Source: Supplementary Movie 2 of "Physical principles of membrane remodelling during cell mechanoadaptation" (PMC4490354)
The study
The authors change the spreading area (by stretching the substrate) or the volume (by changing medium osmolarity) of adherent mouse embryonic fibroblasts, and film how the cell membrane responds.

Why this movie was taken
It is part of the basic description of the response to lowered osmolarity. Cells carry pEYFP-mem, a palmitoylated fluorescent protein that labels membranes (shown in grey), and are seeded on fibronectin-coated silicone (PDMS). Three cells are stacked vertically, first in iso-osmotic medium, then in hypo-osmotic medium: 50% of the original osmolarity (top) or 0%, de-ionized water with calcium and magnesium corrected (middle and bottom). The strip to the right of each cell enlarges the white box. The printed clock runs from 0.0 to 3.0 min over about 16 frames (about 12 s apart if evenly spaced; the interval is not stated). Scale bar 20 µm. Brightness is not corrected for photobleaching.

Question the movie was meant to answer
What, if anything, happens to the cell membrane and cell shape after osmolarity is lowered, and does it depend on the size of the drop?

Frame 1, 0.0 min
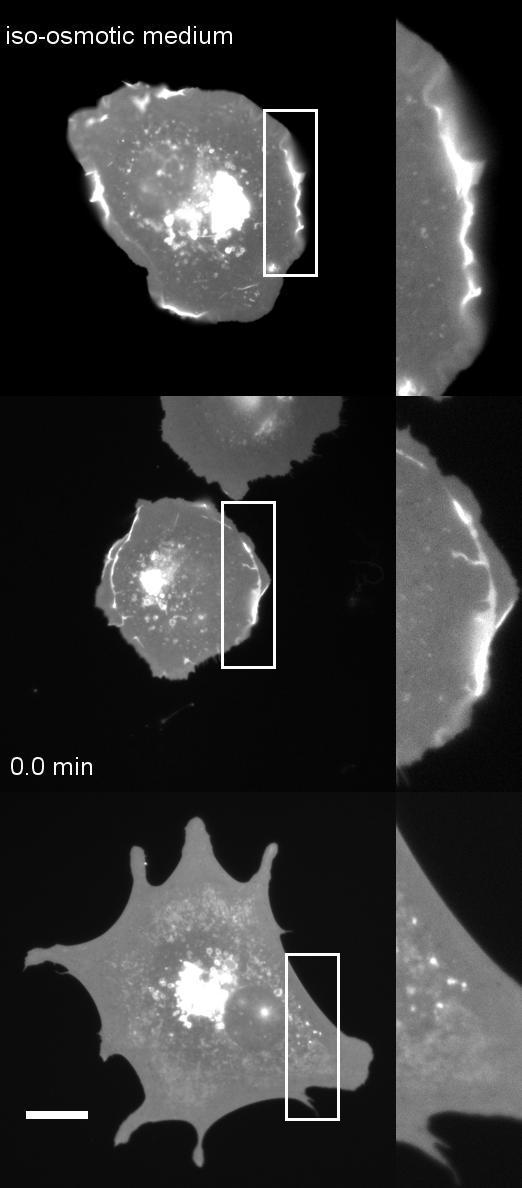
These fibroblasts are flat, adherent cells, each enclosed by a plasma membrane that barely stretches before it ruptures and is tied to an actin cortex beneath. To change shape or volume, a cell must draw on stored membrane (folds, ruffles, caveolae, exocytosed vesicles) or store any excess. Lowering osmolarity will drive water inward faster than the cell can shed solutes, so swelling should raise membrane tension and show which stores are used, and whether a full dilution demands more than a half one.

For now all three cells are in iso-osmotic medium and serve as their own baseline. The palmitoylated pEYFP-mem marks the surface as an even sheet and also labels a dense juxtanuclear cluster, probably Golgi and recycling endosomes, with scattered vesicles around it. The top and middle cells are spread as discs and carry intense, wavy ridges along their margins, most likely actin-driven ruffles where folded membrane stacks more label into the light path. The bottom cell lacks such ridges: its smooth edges arc inward between protrusions that are probably anchored at their tips, a shape expected of a contractile cell under tension. The cells therefore start with different visible folds, which will complicate comparing the doses.

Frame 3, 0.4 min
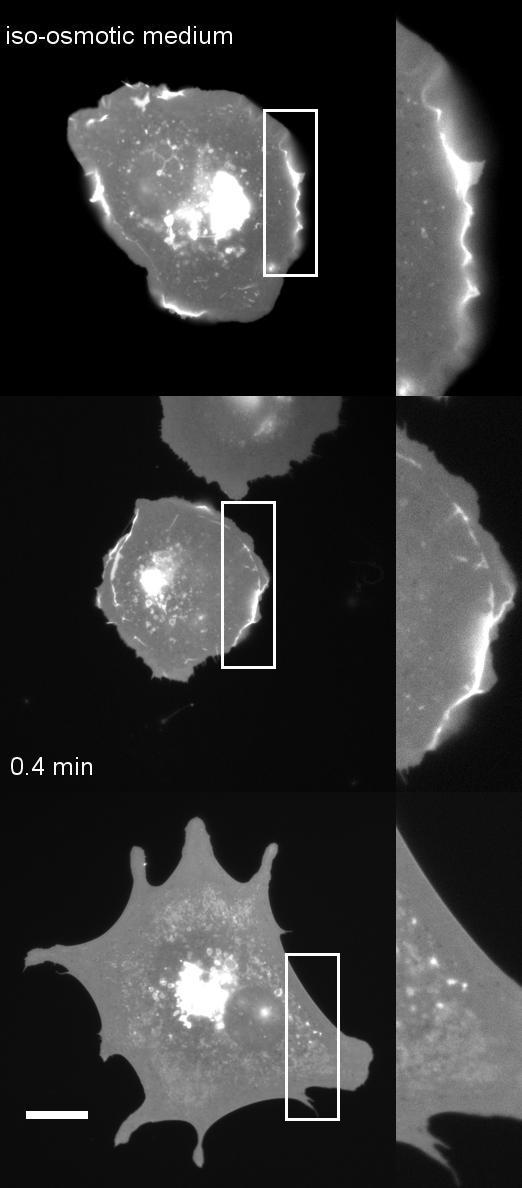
In unchanged iso-osmotic medium, the middle fibroblast keeps rebuilding its margin, folding membrane in one place while releasing it in another. Along the upper part of its boxed edge, the pEYFP-mem ridge thins and breaks into fragments, and its inward side branch shrinks to a remnant. Meanwhile a new ridge forms along the lower edge within about 12 s and persists, and the thin lamella beyond the ridges changes outline slightly. This turnover in seconds supports the reading of these ridges as ruffles, probably built by actin polymerization and lost as the filaments disassemble or flow back. The cell's spread area hardly changes, so local folding and unfolding roughly balance.

The top cell's ruffles only flex in place. The bottom cell keeps its smooth, inward-curved edges with little vesicle movement; its first two frames are the same image, so its stillness here rests on a single step, from 0.2 to 0.4 min. Losing one ruffle is therefore normal here; an osmotic effect would need to be coordinated around the cell or produce a different structure.

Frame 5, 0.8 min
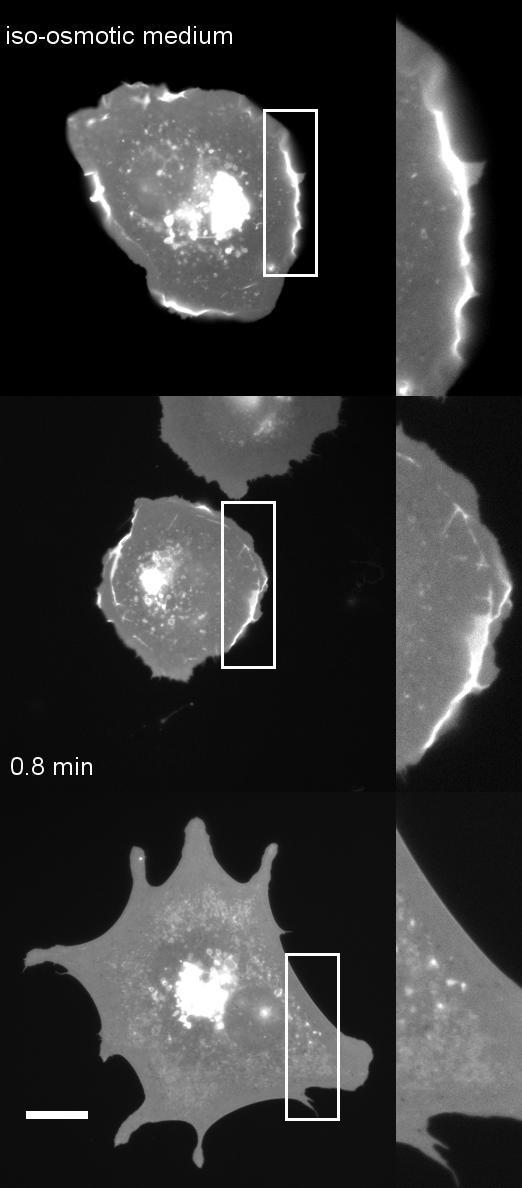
In iso-osmotic medium the top fibroblast is now adding folds too, so ruffle turnover is not peculiar to the middle cell. Within about 12 s its boxed ridge lengthens toward the lower end of the box, where the margin had shown only a diffuse haze, and the new stretch persists while its scallops partly smooth out. The ridge along the cell's bottom edge also lengthens. Actin polymerization is probably lifting more of the margin into a ruffle, although part of the sharpening could be an existing fold tilting into focus.

In the middle cell, the lower ridge spreads on its inner side into a broad veil, as expected if a raised membrane sheet is leaning back over the cell; the thin fragments above it persist. All three outlines are nearly constant, and the bottom cell stays ruffle-free, with only small vesicle shifts. Visible folding therefore varies without a measurable change in spread area, and the two ruffled cells will meet dilution with folds still forming.

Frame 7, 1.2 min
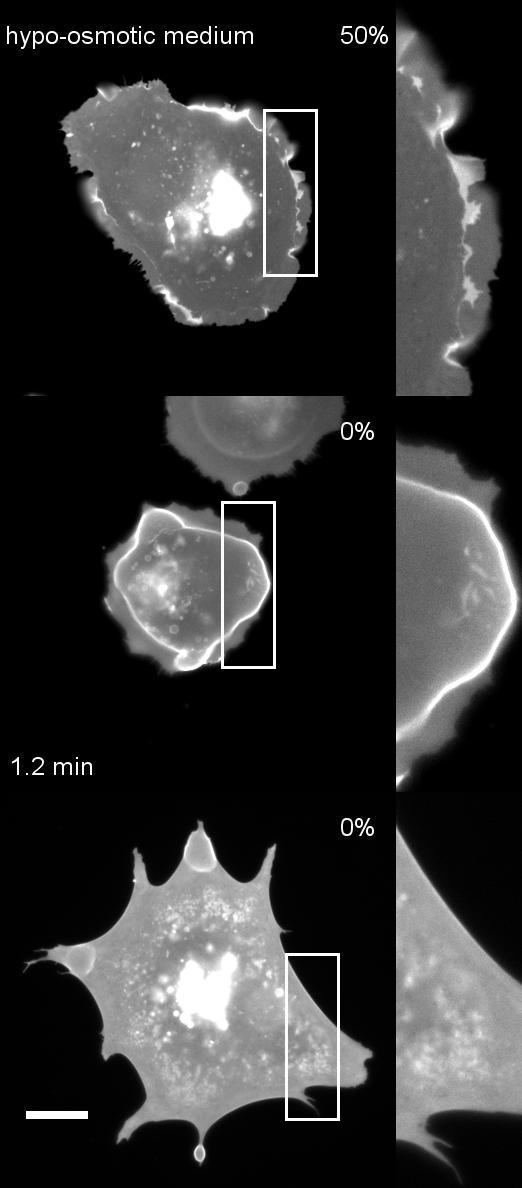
Dilution has driven water into the cells, and the responses already differ in the first hypo-osmotic frame; no such change was visible at 1.0 min. In the middle cell (0%), the separate ruffles are replaced by one smooth pEYFP-mem contour, set mostly inside a flat, jagged lamella that keeps roughly the original footprint. The cell body has probably inflated into a dome, its steep sides seen edge-on, while adhesions hold the lamella down. Unfolded ruffles could supply that membrane, but the partly visible neighbour, also at 0% and without ridges in view, gains a similar contour inside its lamella. Two bulges on the middle cell's contour and a brief ring at the neighbour's tip suggest local blebbing.

At 50%, the top cell's boxed, left and bottom ruffles thin, fragment or shift, while a long, thick ridge appears along its upper margin and its flat edge spreads slightly and turns spiky. Its membrane is refolded rather than simply used up, which suggests a milder demand. The bottom cell (0%) swells as rounded bulges in its protrusions, whose tips narrow, while its arced edges hold, so starting shape may matter too. A focus shift at medium exchange may sharpen margins but would not create the contours or bulges.

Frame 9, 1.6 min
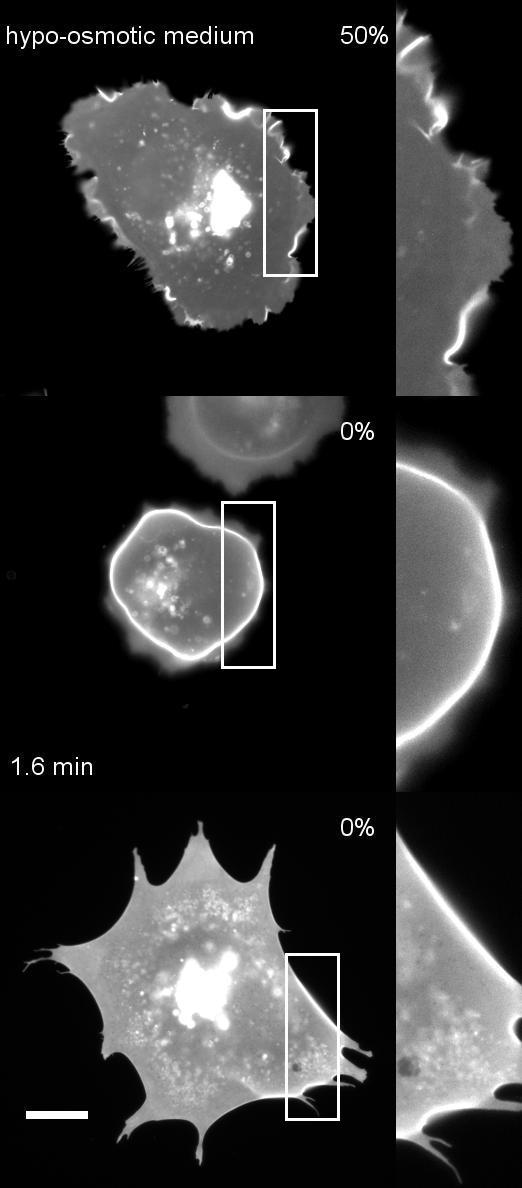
The fully diluted cells now redistribute their early, local swelling. In the middle cell, pressure is probably pulling the surface toward one dome: the pEYFP-mem contour rounds, and its lower bulge, then its upper one, merges into it. The fading of the worm-like internal folds would fit further unfolding, but the lamella and neighbouring cell blur too, so a focus change by 1.6 min may explain it.

The bottom cell's protrusion bulges also flatten within 24 s, so fluid has probably spread into the body. Its lateral and lower edges brighten as if steepening. Its boxed-side protrusion loses its broad end, leaving thin prongs, and its other protrusions thin to points or fibres; membrane is probably withdrawn between the sites where adhesions still hold the tips. A small dark spot in the box may be a fluid-filled vacuole, but one frame cannot settle that.

At 50%, most of the boxed ridge fragments fade, while a small hooked fold at the lower end of the box lengthens into a sharp ridge by 1.6 min and another fold forms near its upper end. Actin-driven ruffling therefore probably survives mild dilution.

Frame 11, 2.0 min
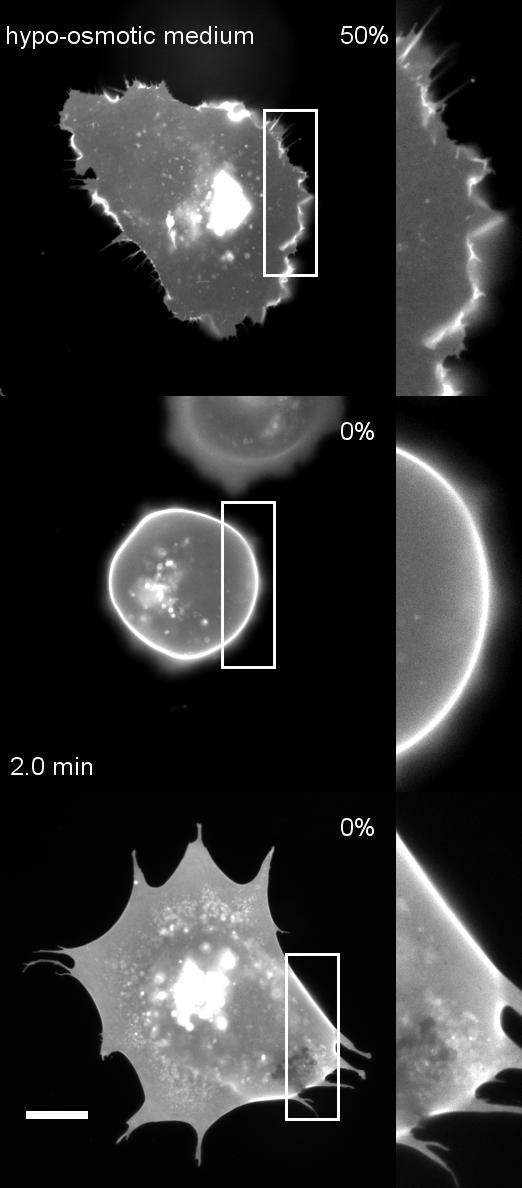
The fully diluted middle fibroblast has become almost a spherical cap. Its pEYFP-mem contour loses the last shallow dents and turns nearly circular, in two similar steps to 1.8 and then 2.0 min, as expected if pressure is smoothing a tense surface. The circle stays about 47 µm across, so any further swelling must go upward. The surrounding lamella almost disappears; it may be feeding membrane into the dome, but the neighbour's lamella blurs too, so focus contributes.

In the bottom cell, the protrusion opposite the box now withdraws as well, leaving three thin fibres around a rounded notch by 1.8 min, so edge retraction is not confined to one side. Beside the boxed protrusion, the single dark spot becomes a patch of irregular dark areas that persists and spreads, while the upper edge straightens and the prongs thin. Swollen fluid compartments, or ventral membrane lifting off the substrate, could explain it; the lack of clear bright rims argues against one simple vacuole.

At 50%, the boxed lamella folds back into a continuous scalloped ridge, exposing thin spikes, probably retraction fibres or filopodia. Its folding capacity is clearly not exhausted.

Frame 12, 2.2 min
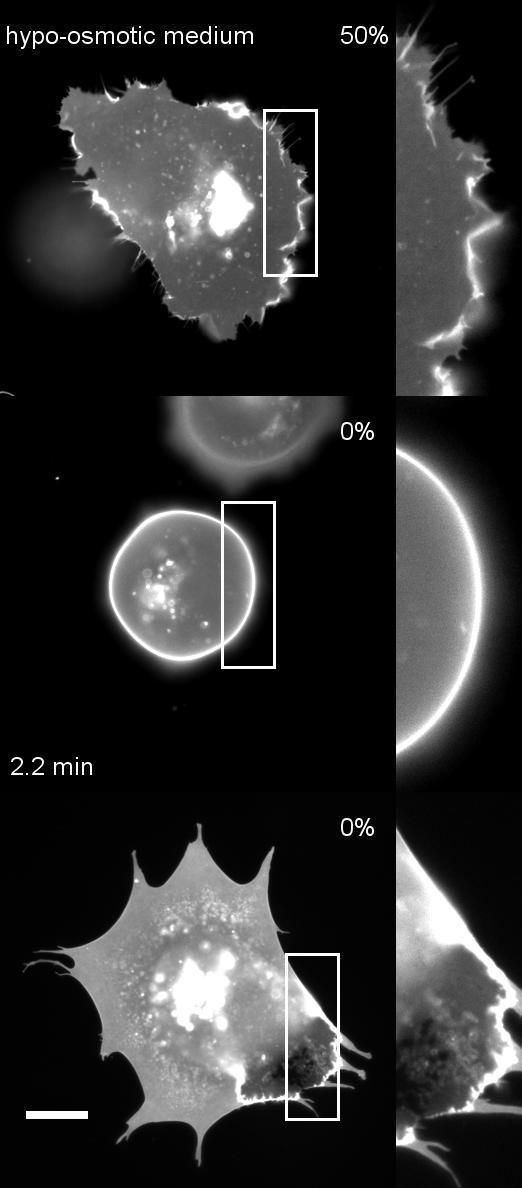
The bottom cell (0%) has probably torn its upper membrane over the withdrawing protrusion. Within about 12 s the pEYFP-mem signal in a sharply bounded area there falls to roughly half, while intense, jagged label piles up along its margins, as if one of two stacked membranes had recoiled into a crumpled rim. The prongs and outer footprint stay put, so an adherent lower membrane probably remains. The earlier dark patches persist inside the area, which favours a ventral origin over a vacuole in the cell body. A large bleb lifting the upper membrane out of focus is the main alternative, and might explain the diffuse glow nearby. Elsewhere this cell hardly changes, so the failure is still local.

The middle cell, equally diluted, shows no visible gap: its contour rounds further and draws in by about 1 µm on the boxed side, consistent with upward doming. The 50% cell keeps its ruffles and spikes. Full dilution is thus not uniformly destructive. The ruffled cell may simply have had more membrane to unfold, although the neighbour, with no ridges in its visible part, has also domed without a visible gap.

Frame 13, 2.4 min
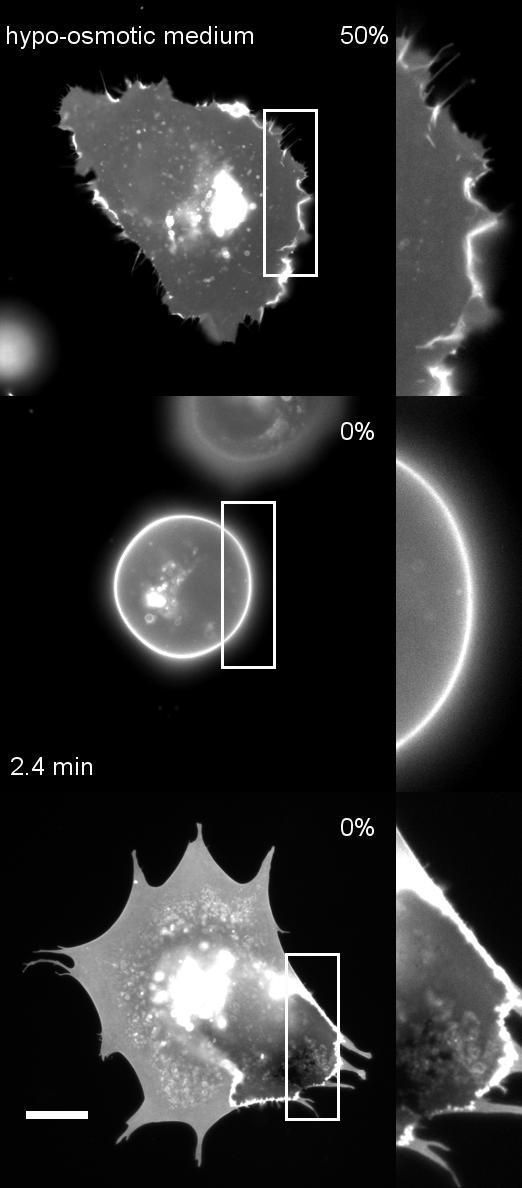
The bottom cell (0%) is losing the upper membrane over a wider area: in about 12 s the low-signal zone advances by up to roughly 15 µm, across the near side of the nucleus to the edge of the juxtanuclear cluster, far faster than ruffles have moved here. Label thickens along its upper flank and beside the cluster, as expected if a torn sheet is recoiling and crumpling. Most of the area vacated has lost its diffuse glow, which now lies farther inward over the nucleus and flank; this weakens the bleb alternative, though a detached sheet lifting without a hole remains possible. Prongs and far-side edges hold, so the adhesions and lower membrane probably survive, and the granular patches left behind may be ventral membrane or trapped vesicles.

The middle cell (0%) shows no gap and its contour narrows slightly, from about 46 to 44 µm, now almost perfectly circular. Rounding up off the substrate could do this, but so could a different focal section through the dome. Ring-like vesicles persist inside. At 50%, ruffles and spikes persist, again without rounding or visible rupture.

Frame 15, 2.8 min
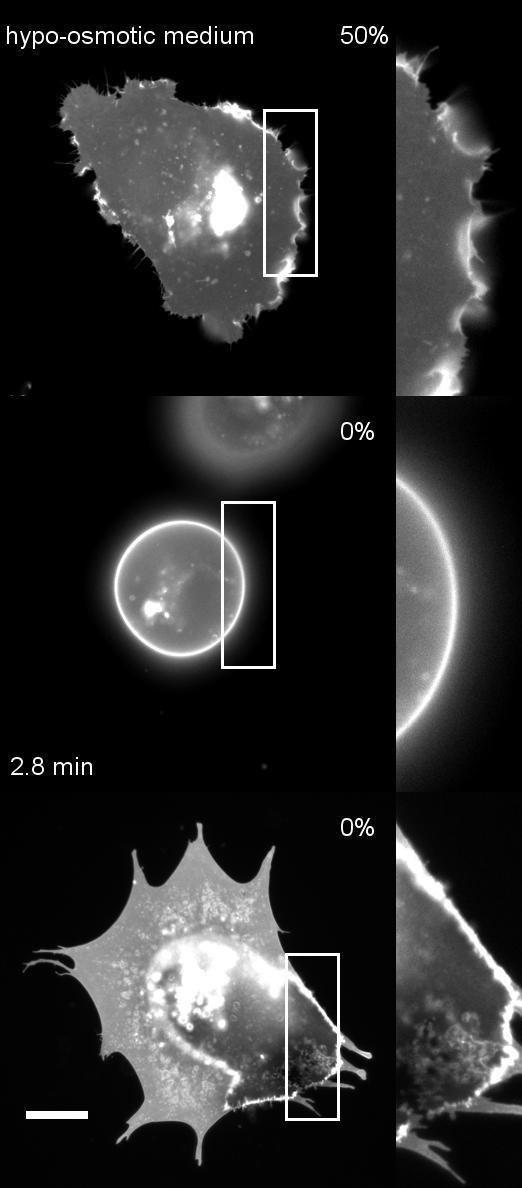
The bottom cell (0%) has probably extended its tear around the juxtanuclear cluster, in a jump after a pause: the low-signal zone hardly moves until 2.6 min, then by 2.8 min its pEYFP-mem rim loops around the far side of the cluster. Attachments to the perinuclear cytoskeleton may have held the recoiling membrane until they gave way. The cluster's saturated mass breaks into separate blobs against a darker interior, as if overlying folds had been pulled off or organelles dispersed, and the thick label along the upper flank thins as membrane withdraws. The rim's continuity favours one widening hole, though a lifted sheet remains possible. The prongs and far-side arcs still hold.

The middle cell (0%) still shows no gap; its contour narrows to about 41 µm by 2.6 min and holds there to 2.8 min. Different vesicles come into view and the neighbour blurs, so a higher focal section could explain this as well as rounding up. Loss of fluid is another possibility, since distilled water often makes rounded CHO cells rupture slowly and shrink [PMC7750460]; the membrane label would not report such a leak.

At 50%, the boxed margin replaces spikes with a rounded lamellar fold and its ridges broaden, showing that edge remodelling continues.

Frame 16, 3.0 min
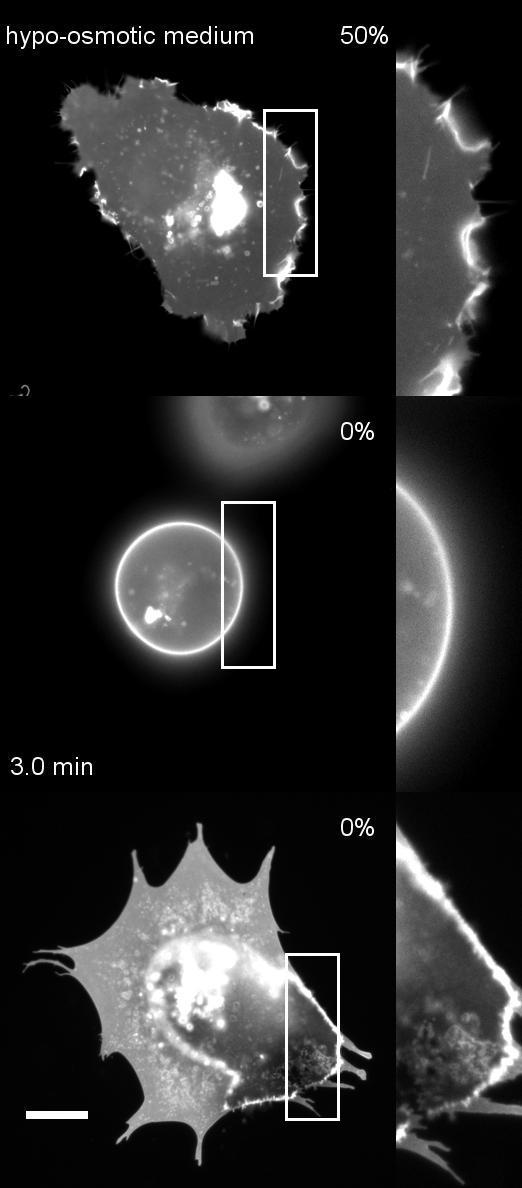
The torn sheet in the bottom cell (0%) has nearly stopped moving. Its pEYFP-mem rim still loops around the juxtanuclear cluster, and the prongs, far-side arcs and granular patches stay in place. Recoil has probably spent the tension that drove it, or reached firmer attachments. After the earlier pause and jump, one quiet interval cannot show that it is finished.

The middle cell (0%) still shows no visible gap and draws in by roughly 0.6 µm on the boxed side, to about 41 µm across. Continued rounding, fluid loss or a slightly different focal section could each explain this.

At 50%, the boxed folds sharpen into cup-shaped ridges and the lower margin turns jagged, so ruffling continues almost two minutes into dilution. In these cells, half dilution leaves spreading and edge dynamics largely intact, whereas full dilution causes either doming, in the middle cell and its neighbour, or probable rupture. So few cells cannot establish that starting folds decide between them, and the neighbour domed with no ridges in view.

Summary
A fibroblast's plasma membrane barely stretches, so water entry must be met by unfolding stored membrane, changing shape, or rupture. In iso-osmotic medium (0.0–1.0 min), the top and middle cells folded and unfolded ruffles within seconds at nearly constant spread area, while the bottom cell stayed smooth-edged. By 1.2 min, dilution had altered all three. At 50%, the top cell's boxed ruffles thinned and fragmented and its margin became spiky, yet a new ridge had already formed along its upper margin, and folds kept forming over roughly the original footprint. At 0%, the middle cell replaced its ruffles with one smooth pEYFP-mem contour, probably the side of a dome, and a partly visible neighbour did the same. The middle contour became nearly circular by 2.0 min and narrowed from about 47 to 41 µm by 3.0 min. The bottom cell (0%) swelled locally and withdrew protrusions on two sides. From 2.2 min it probably tore its upper membrane; the low-signal zone crossed part of the nucleus by 2.4 min and its rim looped around the juxtanuclear cluster by 2.8 min, while thin prongs stayed anchored.

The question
Lowered osmolarity does change membrane and shape, and these cells suggest the size of the drop matters. Half dilution rearranged the edge but left the cell spread and ruffling (2.0, 2.4, 3.0 min); in the study's Supplementary Movies 3, 4 and 7, cells at 50% also stay spread without visible tears in the frames examined from the first dilution. Full dilution abolished ruffles and rounded the middle cell (1.2–3.0 min), and probably ruptured the bottom one (2.2–2.8 min). CHO cells in distilled water likewise round up and often rupture slowly [PMC7750460]. Frames at 0.0–1.0 min provide the baseline. The answer is partial: dose dependence within this movie rests on one cell at 50% and two at 0%, plus a partial neighbour, that differed in starting shape and in outcome. Volume, height, tension and leakage were not measured, and focus changes complicate the reading of rounding and narrowing.

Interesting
First, the ruffled cell showed no visible hole at 0% while a ruffle-free cell probably tore. Folds may act as a protective reserve, but shape and adhesion also differed, and the neighbour domed without a visible tear although no ridges were in view, so confidence is low. Many cells scored for ruffles beforehand, with a viability dye and tension measurements, would test it.

Second, signal in the low-signal zone fell to roughly half, and the zone advanced up to about 15 µm in 12 s, paused, then jumped around the juxtanuclear cluster, leaving prongs and outer arcs in place. Similarly dim, sharply bounded patches open in a ruffle-free cell stretched by 10% in Supplementary Movie 1, which fits loss of one of two stacked membranes. Tethers to the cortex or perinuclear cytoskeleton may hold a recoiling sheet until they fail. I am moderately confident of a tear, less of the tethers. Fast confocal stacks with an actin marker and an impermeant dye would separate a hole from a lifted sheet.

Third, dark patches preceded the low-signal zone in the same protrusion and persisted within it. Water may collect beneath the ventral membrane, or compartments may swell, where failure begins. Confidence is low. TIRF or interference reflection imaging with a dye in the medium would distinguish these.

